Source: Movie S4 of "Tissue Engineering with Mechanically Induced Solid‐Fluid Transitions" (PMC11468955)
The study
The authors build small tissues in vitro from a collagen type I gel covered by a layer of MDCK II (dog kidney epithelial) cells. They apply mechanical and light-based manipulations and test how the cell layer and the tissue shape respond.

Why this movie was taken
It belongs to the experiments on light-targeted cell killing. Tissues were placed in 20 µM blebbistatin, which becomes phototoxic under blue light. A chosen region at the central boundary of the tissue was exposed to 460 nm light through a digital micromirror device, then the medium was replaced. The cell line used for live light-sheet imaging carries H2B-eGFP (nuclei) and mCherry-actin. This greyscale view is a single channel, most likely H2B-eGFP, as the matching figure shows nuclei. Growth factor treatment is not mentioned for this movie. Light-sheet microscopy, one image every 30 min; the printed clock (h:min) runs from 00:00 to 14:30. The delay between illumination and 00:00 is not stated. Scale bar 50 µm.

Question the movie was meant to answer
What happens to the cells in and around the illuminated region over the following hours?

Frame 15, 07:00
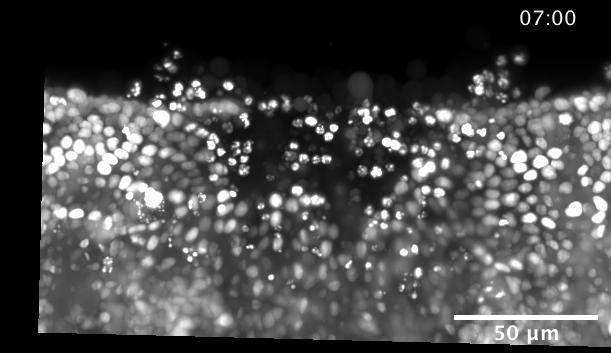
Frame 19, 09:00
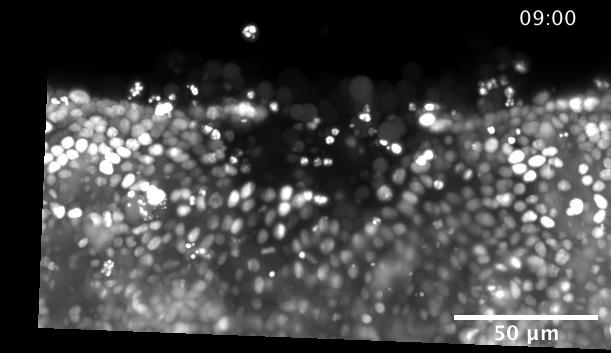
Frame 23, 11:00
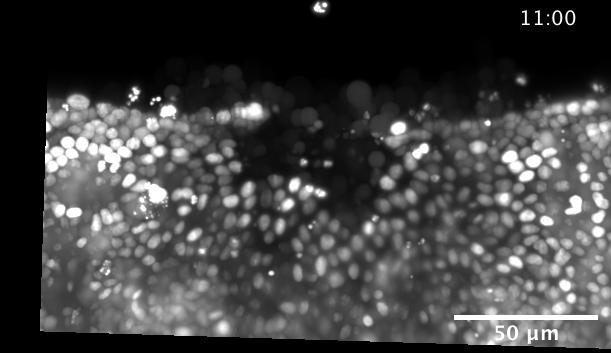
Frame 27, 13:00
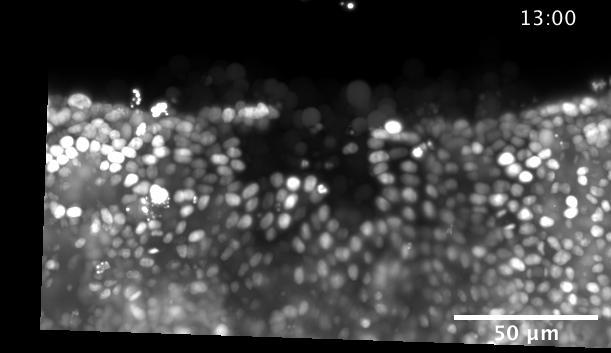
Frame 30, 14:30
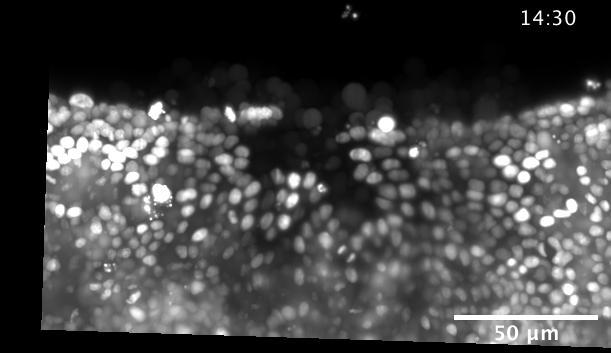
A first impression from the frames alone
Successive loose corpses follow the same path, slow down and stall over the wound. A fragmented nucleus first appears above the left flank at 08:00. It moves toward the wound by roughly 30 µm in the first half hour by the printed bar. Its steps then shrink until it is almost stationary above the patch by 10:00-11:00. A smaller fragment appears on the left at 11:30 and is over the patch by 12:00. Another appears on the left at 13:30 and is over the patch by 14:00-14:30. My notes called this simple drift, but repeated arrivals from one side with a similar stopping zone need another cause. Freely suspended cells normally sediment at micrometres per second, so steps of about 1 µm per minute suggest the bodies are supported, tethered or embedded. Possible causes are a very slow circulation, a mucus or matrix strand, or rolling along an unseen surface. Bodies could be confused with each other at 30 min intervals.

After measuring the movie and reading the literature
Loose dead-cell debris creeps slowly beside the tissue
Four loose dead-cell fragments beside a light-killed patch creep along at up to 34 µm per half hour, and one of the four seems to come to rest above the patch, but similar debris creeps beside a tissue with no light-killed patch, so the wound is probably not the cause.

The decisive tests, depth of the bodies and flow of the medium, cannot be run on these files. The cause below is therefore inferred.

After blue light kills a patch of epithelium, surviving neighbours close in and push corpses out. Most corpses stay as dim spheres along the wound rim. A few brighter fragments lie further out, and the first reader saw successive ones arrive from the left, slow and stall over the wound.

The motion is real. Both tissue flanks shift 0.6 px or less per frame, while body A moves 30, 17, 16, 11 and 2 µm in successive half hours. Four bodies can be followed, and all four go rightward overall. Two clearly slow (A and B). One, A, appears to stall, and the top edge of the image cuts it for most of that time. C is still moving when the movie ends. D passes the supposed stopping zone and leaves. Using uncut frames only, A still slows, but its fitted end point shifts by 25 px. B and C first appear in mid-field, so their origin is unseen. The dark patch is wide enough that stopping above it means little.

The reader's physical point is fair. A body this size should sink at about 1-3 µm per second and wander about 18 µm per half hour; A's late steps are smaller. Something supports or holds it. A tether is not needed. The same microscope model is described elsewhere as inverted, with samples on foil in a curved holder. Debris lying on such a floor would be seen creeping sideways. The source paper does not describe its holder and lists two objectives, so this geometry is not certain.

Movie S2, a cut tissue without targeted light killing, is the useful control. Five hand-linked bodies creep at comparable speeds. Of three longer tracks, one slows 36.7, 7.5, 3.2, 0.5 µm per half hour and two do not. Slow creep, and occasional slowing, are therefore not special to a light-made wound. S5 cannot test this.

Chamber flow remains a serious rival: a shared direction favours it, unequal speeds at similar positions count against it. A strand or gel over the wound cannot be excluded, but only one body of four fits it.

The paper shows A at 12 h in Figures 4b and S13, and a fragment matching C at 16 h in 4b, without comment. What is left as new is the track measurement, which says little about biology. Beads in the medium or the raw 3D stacks would decide the cause.

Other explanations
1. Slow flow in the chamber: about 20%. For: 4 of 4 bodies share a rightward sense. Against: speeds differ at similar x (A 17 µm per step from x = 199; C 33.5 from 200; B 32 from 228), so one steady flow does not fit unless they lie at different depths, which is untested. Free bodies should sink away.
2. Tether, mucus, DNA or gel near the wound: about 10%. For: A's small late steps; dim extruded corpses keep their places for hours. Against: S2 shows similar creep and one near stop without a light wound. A strand would be invisible in this channel, so its absence from view is no evidence.
3. Free Brownian motion alone: about 3%. Early steps are Brownian-sized (expected 18-34 µm). A sequence like A's (four steps above 10.7 µm in one direction, then two below 4.1) arose in 0.02% or less of simulated walks, uncut frames only. The criterion was chosen after seeing one track.
4. Registration or stage artefact: about 2%.
5. Mistaken identity at 30 min sampling: about 5%; unlikely for A to frame 23, possible for B, C, D and for A after frame 26.

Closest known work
Nearest paper opened: PMC11468955 (source). Same movie; shows two of the bodies in Figure 4b and extruded corpses in S13, but no tracks or explanation. Left as new: only the track measurements.
PMC9388485 (passages opened): same microscope model; inverted detection, FEP foil, curved holder, debris in the light path, correction of sample drift. Does not track loose debris.
PMC11093739 (passages opened): a later dual-view instrument with foil chambers and horizontal detection; no debris tracks in the passages read.
PMC7920282 and PMC12074233 (not opened, abstracts only): MDCK under flow; cell detachment and convection on a heated chip. Different questions.
No search returned this exact pattern; the search covered openly licensed titles and abstracts only. That debris settles and creeps is general knowledge, not taken from a paper opened here.

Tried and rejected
One position-dependent flow field: pooled slope 0.51, fixed point 343 px, but residuals 7.3 µm and different speeds at similar x. Registration: rejected. Free diffusion alone: rejected for A, with a criterion chosen afterwards. Refit without the cut-off frames: slowing holds, but the end point moves from 321 to 346 px, which weakens the exact stopping place. S2: a second detection finds the same two bright bodies P1 and P2, one bright body per frame where each is present; P1 is missing in frame 6, P2 in frame 16, and both later lie at the lower image border, so their ends are also cut off. P2's last step is its largest sideways one (34 µm), against slowing. S2 bodies share no sideways direction, but 5 of 5 move away from the tissue edge overall, which a floor slope or a flow could both give; residual tissue shift there is up to 1.4 px per frame. S5: one speck leftward by eye in frames 6-10, partly hidden by the clock and detected reliably in only 3 frames; not used.

